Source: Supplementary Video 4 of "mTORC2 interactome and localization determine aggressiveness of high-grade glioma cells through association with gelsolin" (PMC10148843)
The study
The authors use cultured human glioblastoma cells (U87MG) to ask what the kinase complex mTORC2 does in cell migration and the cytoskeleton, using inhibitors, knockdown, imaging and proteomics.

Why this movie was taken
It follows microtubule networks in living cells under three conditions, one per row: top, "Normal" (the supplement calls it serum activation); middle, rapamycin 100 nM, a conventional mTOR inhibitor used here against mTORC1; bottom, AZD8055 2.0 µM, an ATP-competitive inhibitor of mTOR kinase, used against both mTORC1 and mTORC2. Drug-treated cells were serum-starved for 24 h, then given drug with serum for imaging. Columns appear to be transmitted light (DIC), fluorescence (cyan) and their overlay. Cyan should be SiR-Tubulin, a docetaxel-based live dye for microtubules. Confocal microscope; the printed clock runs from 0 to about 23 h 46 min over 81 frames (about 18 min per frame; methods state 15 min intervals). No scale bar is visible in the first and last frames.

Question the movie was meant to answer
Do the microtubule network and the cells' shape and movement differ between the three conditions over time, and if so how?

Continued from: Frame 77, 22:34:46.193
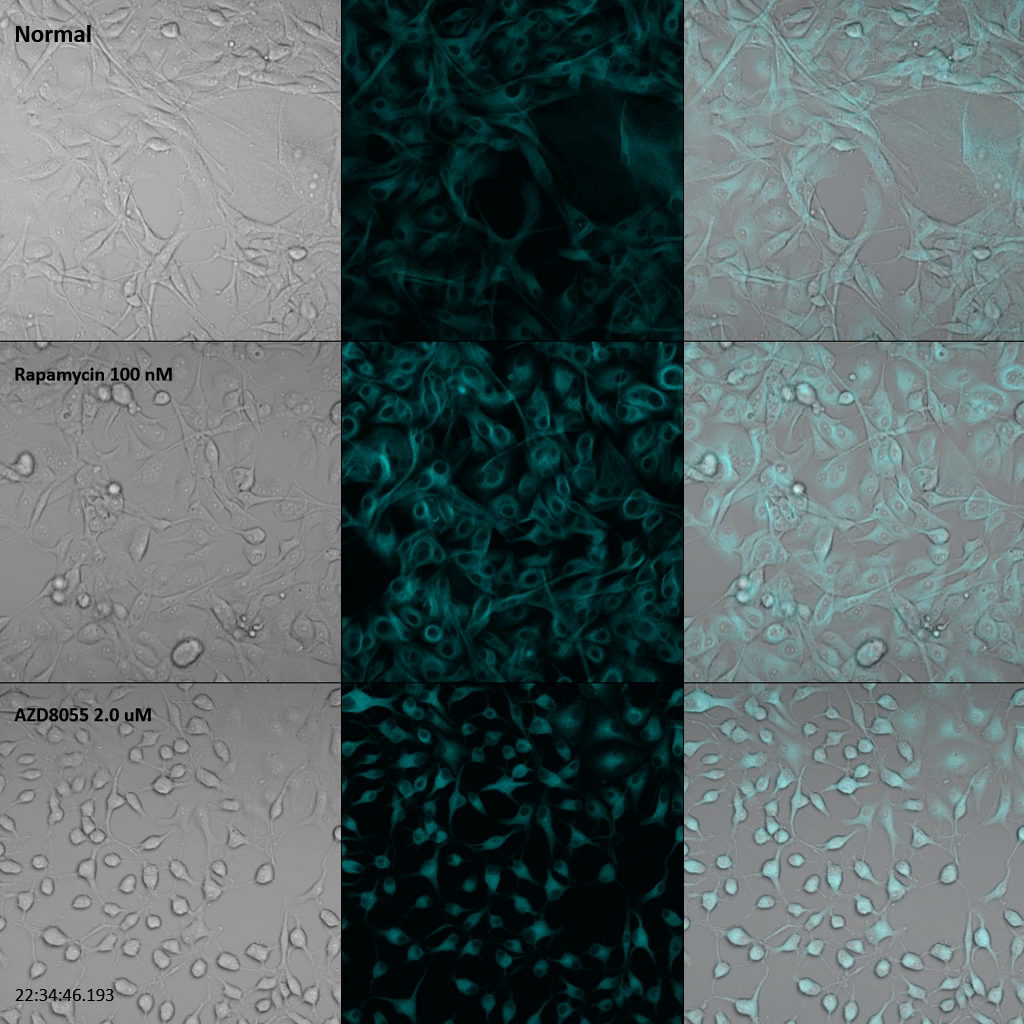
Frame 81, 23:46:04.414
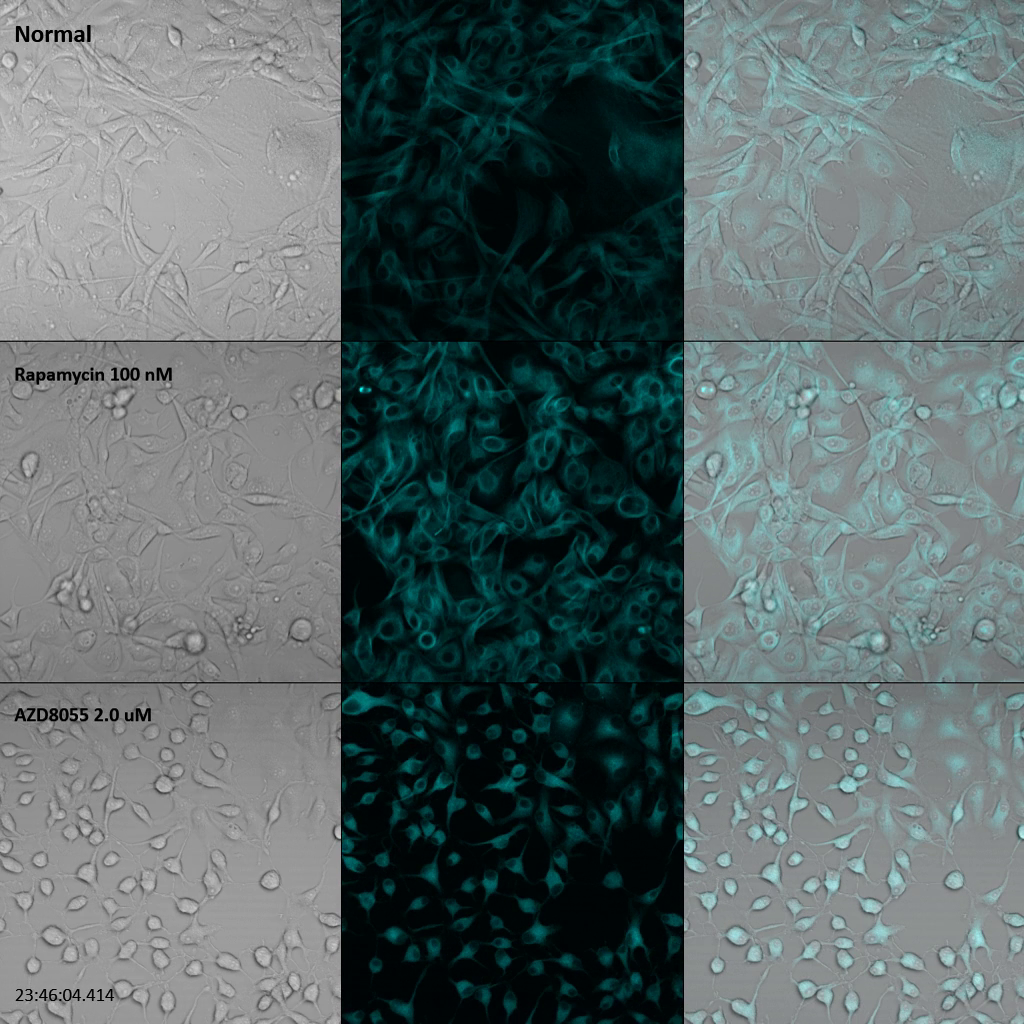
Rapamycin-treated cells are still assembling spindles as the recording ends, almost 24 hours in. A rounded cell near the top gathers SiR-Tubulin into a focus by 23:10, which becomes paired foci by 23:46, consistent with a bipolar spindle; another at lower right also carries an intense focus. Their interphase neighbours continue regrouping into polygonal and elongated cells.

Among serum-activated cells, the strands bordering the oval gap's right side thin and draw into separate tapered fans, opening it toward the giant cell. Tension probably exceeded attachment there. The giant cell's sharp sheet edge shrinks to a short arc, suggesting partial retraction or refolding.

AZD8055-treated bodies remain compact and nearly in place, with small process changes and no clear spindle. Overall, microtubule arrays persist under both drugs, but only AZD8055 broadly limits spreading and travel. That fits an mTORC2 role in adhesion and actin organisation, though this movie cannot exclude deeper mTORC1 inhibition or effects before imaging.

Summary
U87MG cells move by coupling actin protrusion and adhesion to microtubules that support long processes and, at division, are rebuilt into spindles. Serum-activated cells stay spread and elongated, moving from a crowded field into aligned bundles around a central gap, which is a clean oval by 21:23. Their giant cell changes from a fan to a Y-shaped array (about 04:09), a lens-like sheet (15:44) and a diffuse array.

Rapamycin-treated cells begin sparse and mixed in shape, then migrate, divide and respread into a dense polygonal network: the area carrying microtubule signal rises from about 40% to 78% of the field. Some divisions are abnormal, including a probable tripolar one at 13:22 and a mitosis longer than two hours. They still form spindles at the end.

AZD8055-treated cells are mostly compact and teardrop-shaped from the first frame, and their covered area stays near 31–38%. Five cells show clear spindles in the first four hours, one at about 07:00 and one at 21:41, and these divide. Their daughters respread slowly and unevenly. Their thin, microtubule-filled processes bend, shorten and redirect with little body travel, and the longest arms are fewer by the end. SiR-Tubulin, a taxane-based dye, could influence microtubules and mitosis in every row.

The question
The movie answers it partly. Shape and movement clearly differ: at 04:09, 10:23, 15:44 and 23:46, serum-activated and rapamycin-treated cells are spread and rearranging, while most AZD8055-treated bodies remain compact and nearly in place. Between frames, local displacement in AZD8055 is about one third to two fifths of that in serum throughout; rapamycin starts at least as fast as serum and slows to about 60% of it as the field fills. Microtubules persist in all conditions. They form extended fibrous arrays in spread cells but are packed into small bodies and thin processes under AZD8055, which could be a consequence of cell shape.

An mTORC2 role fits other glioma work, where an ATP-competitive mTOR inhibitor disturbed actin and focal adhesions and slowed migration more than rapamycin did [PMC4489161]. In that work 24 h of rapamycin spared mTORC2, although in fibroblasts prolonged rapamycin inhibits it too [PMC3560233]. However, in the companion RICTOR-knockdown movie cells keep long microtubule arrays and move nearly as much as their controls, so the compact, static state here is not reproduced by that knockdown alone. Incomplete knockdown, fuller mTORC1 inhibition or off-target effects remain possible. The AZD8055 difference exists at time zero, so its onset is missed. One field per condition, unequal density and no single-cell tracking limit measurement.

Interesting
1. AZD8055-treated cells complete early mitoses, then rarely show spindles. Cells already committed to division may finish while others stop in interphase. I am moderately confident in the decline and unsure of the cause. FUCCI imaging, EdU labelling and mitotic counts would test it, with mTORC2-specific Rictor knockdown to separate the complexes.

2. AZD8055 slows respreading after mitosis without abolishing it. Some serum-activated daughters flatten within about 18 minutes; both daughters of the first AZD8055 division take roughly five hours to flatten, another pair stays teardrop-shaped, and the last pair tapers within about 18 minutes. In the companion actin movie, many rounded AZD8055-treated cells also spread over several hours. Compactness may therefore be the usual interphase state under the drug rather than a mitotic defect. Confidence is moderate because few pairs were followed. Paxillin and F-actin imaging through division, drug washout and Rictor or Raptor knockdown would test this. A few broad cells at upper right may be less sensitive, and single-cell phospho-AKT and phospho-S6 staining could check.

3. The giant serum-activated cell repeatedly reshapes while a round doublet rides on it until about 18:07, when the doublet comes apart at a neighbouring bundle and its members shrink away. It may be polyploid, and the doublet was probably loosely attached, unhealthy cells. Confidence is low. DNA-content and viability staining with three-dimensional membrane imaging would test this.

